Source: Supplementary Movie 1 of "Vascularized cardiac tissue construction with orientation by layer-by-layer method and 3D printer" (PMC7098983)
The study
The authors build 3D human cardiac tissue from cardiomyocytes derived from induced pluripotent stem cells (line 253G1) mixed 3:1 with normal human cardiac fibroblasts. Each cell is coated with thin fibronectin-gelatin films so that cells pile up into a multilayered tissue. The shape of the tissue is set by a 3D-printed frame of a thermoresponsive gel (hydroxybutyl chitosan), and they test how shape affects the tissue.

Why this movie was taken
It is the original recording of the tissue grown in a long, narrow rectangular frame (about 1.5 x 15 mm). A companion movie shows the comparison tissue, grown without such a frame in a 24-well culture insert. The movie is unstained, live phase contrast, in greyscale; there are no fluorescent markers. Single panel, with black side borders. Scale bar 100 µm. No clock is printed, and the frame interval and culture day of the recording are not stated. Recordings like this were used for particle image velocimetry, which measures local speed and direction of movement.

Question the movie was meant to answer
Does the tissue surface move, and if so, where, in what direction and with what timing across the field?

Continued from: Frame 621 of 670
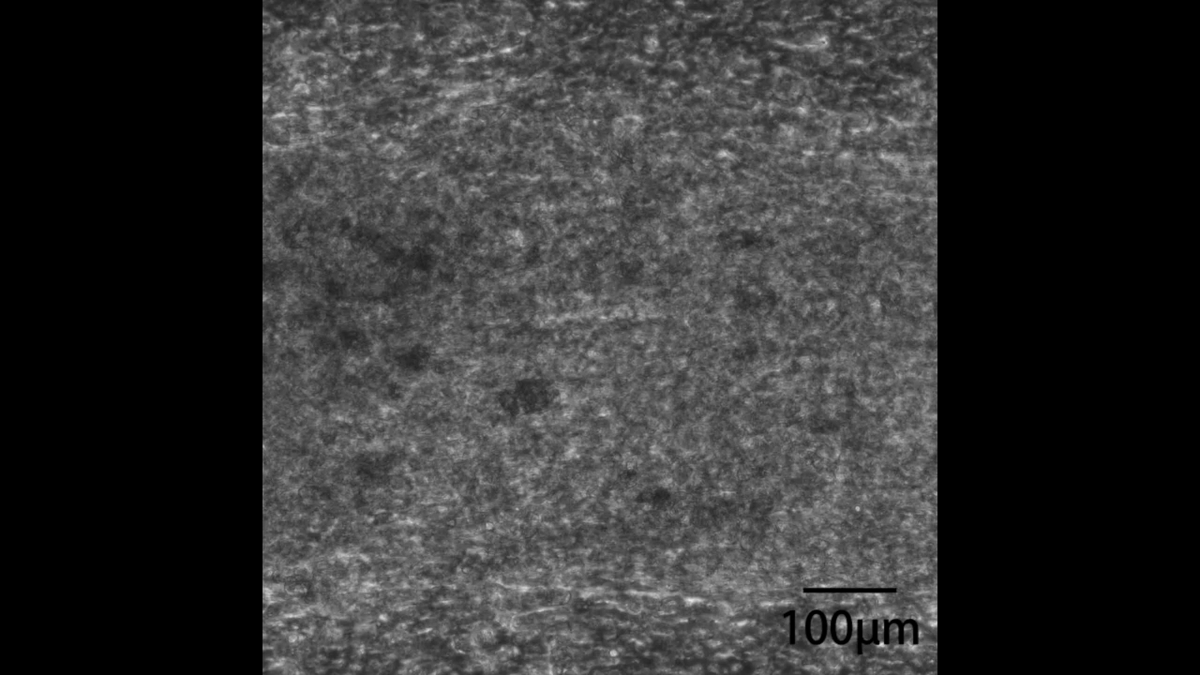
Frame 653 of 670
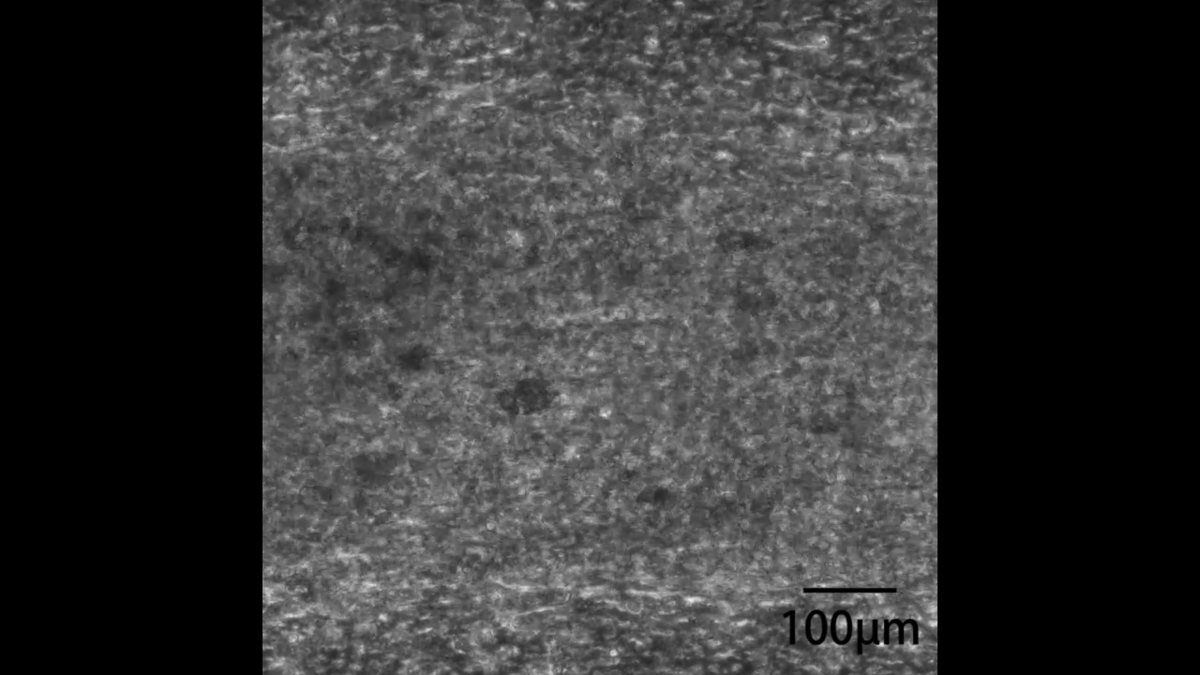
The tissue fires its tenth beat close to schedule, then relaxes. Cells stay in diastole through frame 637, are more than halfway displaced at frame 639, peak near frame 645 and are largely back by frame 653, with just over 1 µm still to recover, the bright spot nearer the middle restored and the smaller cluster rounder. Nine cycles average about 68 frames with no visible extra or missed beat, as expected if one trigger, or external pacing, captures the coupled cells. The last three are slightly shorter, about 66–67 frames, too small a change to call a trend.

Bright cells beside the active flank move roughly 8–10 µm inward and several micrometres along the presumed long axis, then return, the same oblique path as in earlier beats. The opposite flank moves 2–3 µm inward with an along-axis shift in the opposite sense. Shortening combined with uneven anchorage or stiffness could produce this shear, as could pull from beyond the field.

At frame 648 these cells have barely recoiled, so most of the return fits within the next five frames, probably as calcium reuptake releases crossbridges and elastic elements restore the layers.

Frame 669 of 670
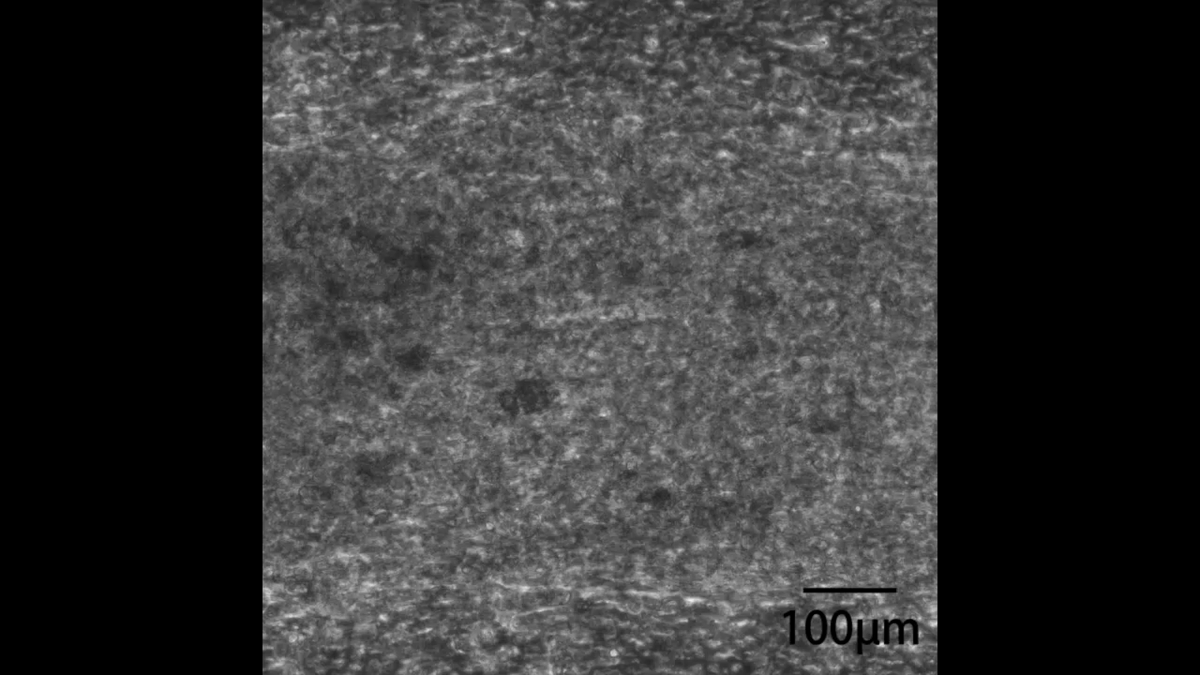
The tissue spends the last interval in diastole, with no beat or aftercontraction. The band beside the active flank drifts back through its last micrometre between frames 653 and 669, the slow tail that follows every beat, while the bright spot nearer the middle and both clusters keep their places. The tenth contraction itself lasted about 17 frames. Calcium is probably back near resting levels, with elastic elements holding the layers in shape.

Over ten beats the surface moves in regular pulses about 68 frames apart and returns to the same rest positions within about 0.2 µm. Motion is largest beside one flank, directed obliquely inward by about 10 µm; the opposite flank moves 2–3 µm toward it, and the central cluster, near the meeting point, shifts by a similar small amount along the long axis. The interior shortens across the presumed long axis and hardly along it. Both flanks start together at this sampling, so the movie cannot locate a pacemaker, exclude external pacing or show how much of this pattern comes from the narrow frame.

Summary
This tissue works as a coupled contractile sheet. In heart cells generally, an action potential spreads through gap junctions, calcium release recruits crossbridges, and reuptake lets titin and matrix restore the shape; none of these steps is labelled here. The movie shows ten beats, starting near frames 28, 96, 164, 232, 300, 368, 436, 504, 571 and 638. The cycle is about 68 frames (66–69): about 17 of contraction, then rest without extra or dropped beats. Real rate and speed are unknown because the frame interval is not given. Each beat rises in about 4 frames, rounds over a top of about 6, falls in about 7, and ends with a slow tail in which the last micrometre takes another 30 frames or so. Tissue beside one flank moves about 10 µm obliquely inward and returns to the same rest position within about 0.2 µm. The opposite flank moves 2–3 µm toward it. One dominant pacemaker probably drives the rhythm, but external pacing isn't excluded.

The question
The movie answers this largely. The surface clearly moves, in ten pulses (for example frames 28–45, 96–113, 504–521 and 638–655). Movement is largest in the band beside one flank, about 10 µm inward across the presumed long axis and 4 µm along it, in every beat. The opposite flank moves 2–3 µm inward and 1–3 µm along the axis in the opposite sense, so the two sides converge and shear past each other. The interior shortens by roughly 2–3% across the long axis and hardly along it, while both outer margins are slightly stretched. Timing is nearly simultaneous: the active flank starts together along its visible length and the opposite flank within about half a frame. The central cluster's small shift starts 1–2 frames later but also ends earlier, which fits competing pulls better than a travelling front. In control human iPSC-cardiomyocyte monolayers conduction is about 9–11 cm/s (PMC7844414), fast enough to cross this field in less than 10 milliseconds. In the companion tissue grown without the frame, the same kind of tracking gives beats about 58 frames apart and typical shifts near 1 µm, against about 7 µm here. With one field of each and no frame interval, that difference cannot be pinned on the frame, and neither speed nor origin of activation can be given.

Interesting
First, the quiet middle is not inactive. The large central cluster moves only 2–3 µm because it lies near the point on which both sides converge; the tissue around it shortens too. What remains unexplained is why one side travels about three times farther. Its outer border could be softer or less anchored, or the sides could differ in cardiomyocyte content. The pattern is certain, the cause isn't. Troponin and vimentin staining of the same field, with stiffness mapping, would separate these.

Second, shortening runs mainly across the presumed fibre direction. The strip may be held lengthwise, so that it can narrow but not shorten, or deeper layers may have other orientations. The visible area shrinks by about 2–3%, so cells that keep their volume must thicken, which fits the dimming bright spot, the flattening cluster and the changing texture. I'm fairly confident of out-of-plane change, less so of its cause. Fast volumetric imaging and sarcomere staining through the depth would test it.

Third, recoil is slower than onset and has two phases in every beat. Fast and slow relaxation phases are also known from human iPSC-cardiomyocyte sheets, where the slow one was linked to calcium extrusion by sodium-calcium exchange (PMC7511828). Here a viscous matrix is an equally good guess. I'm confident of the two phases, unsure of the cause. A calcium dye, with and without SERCA or exchanger inhibition, would help.

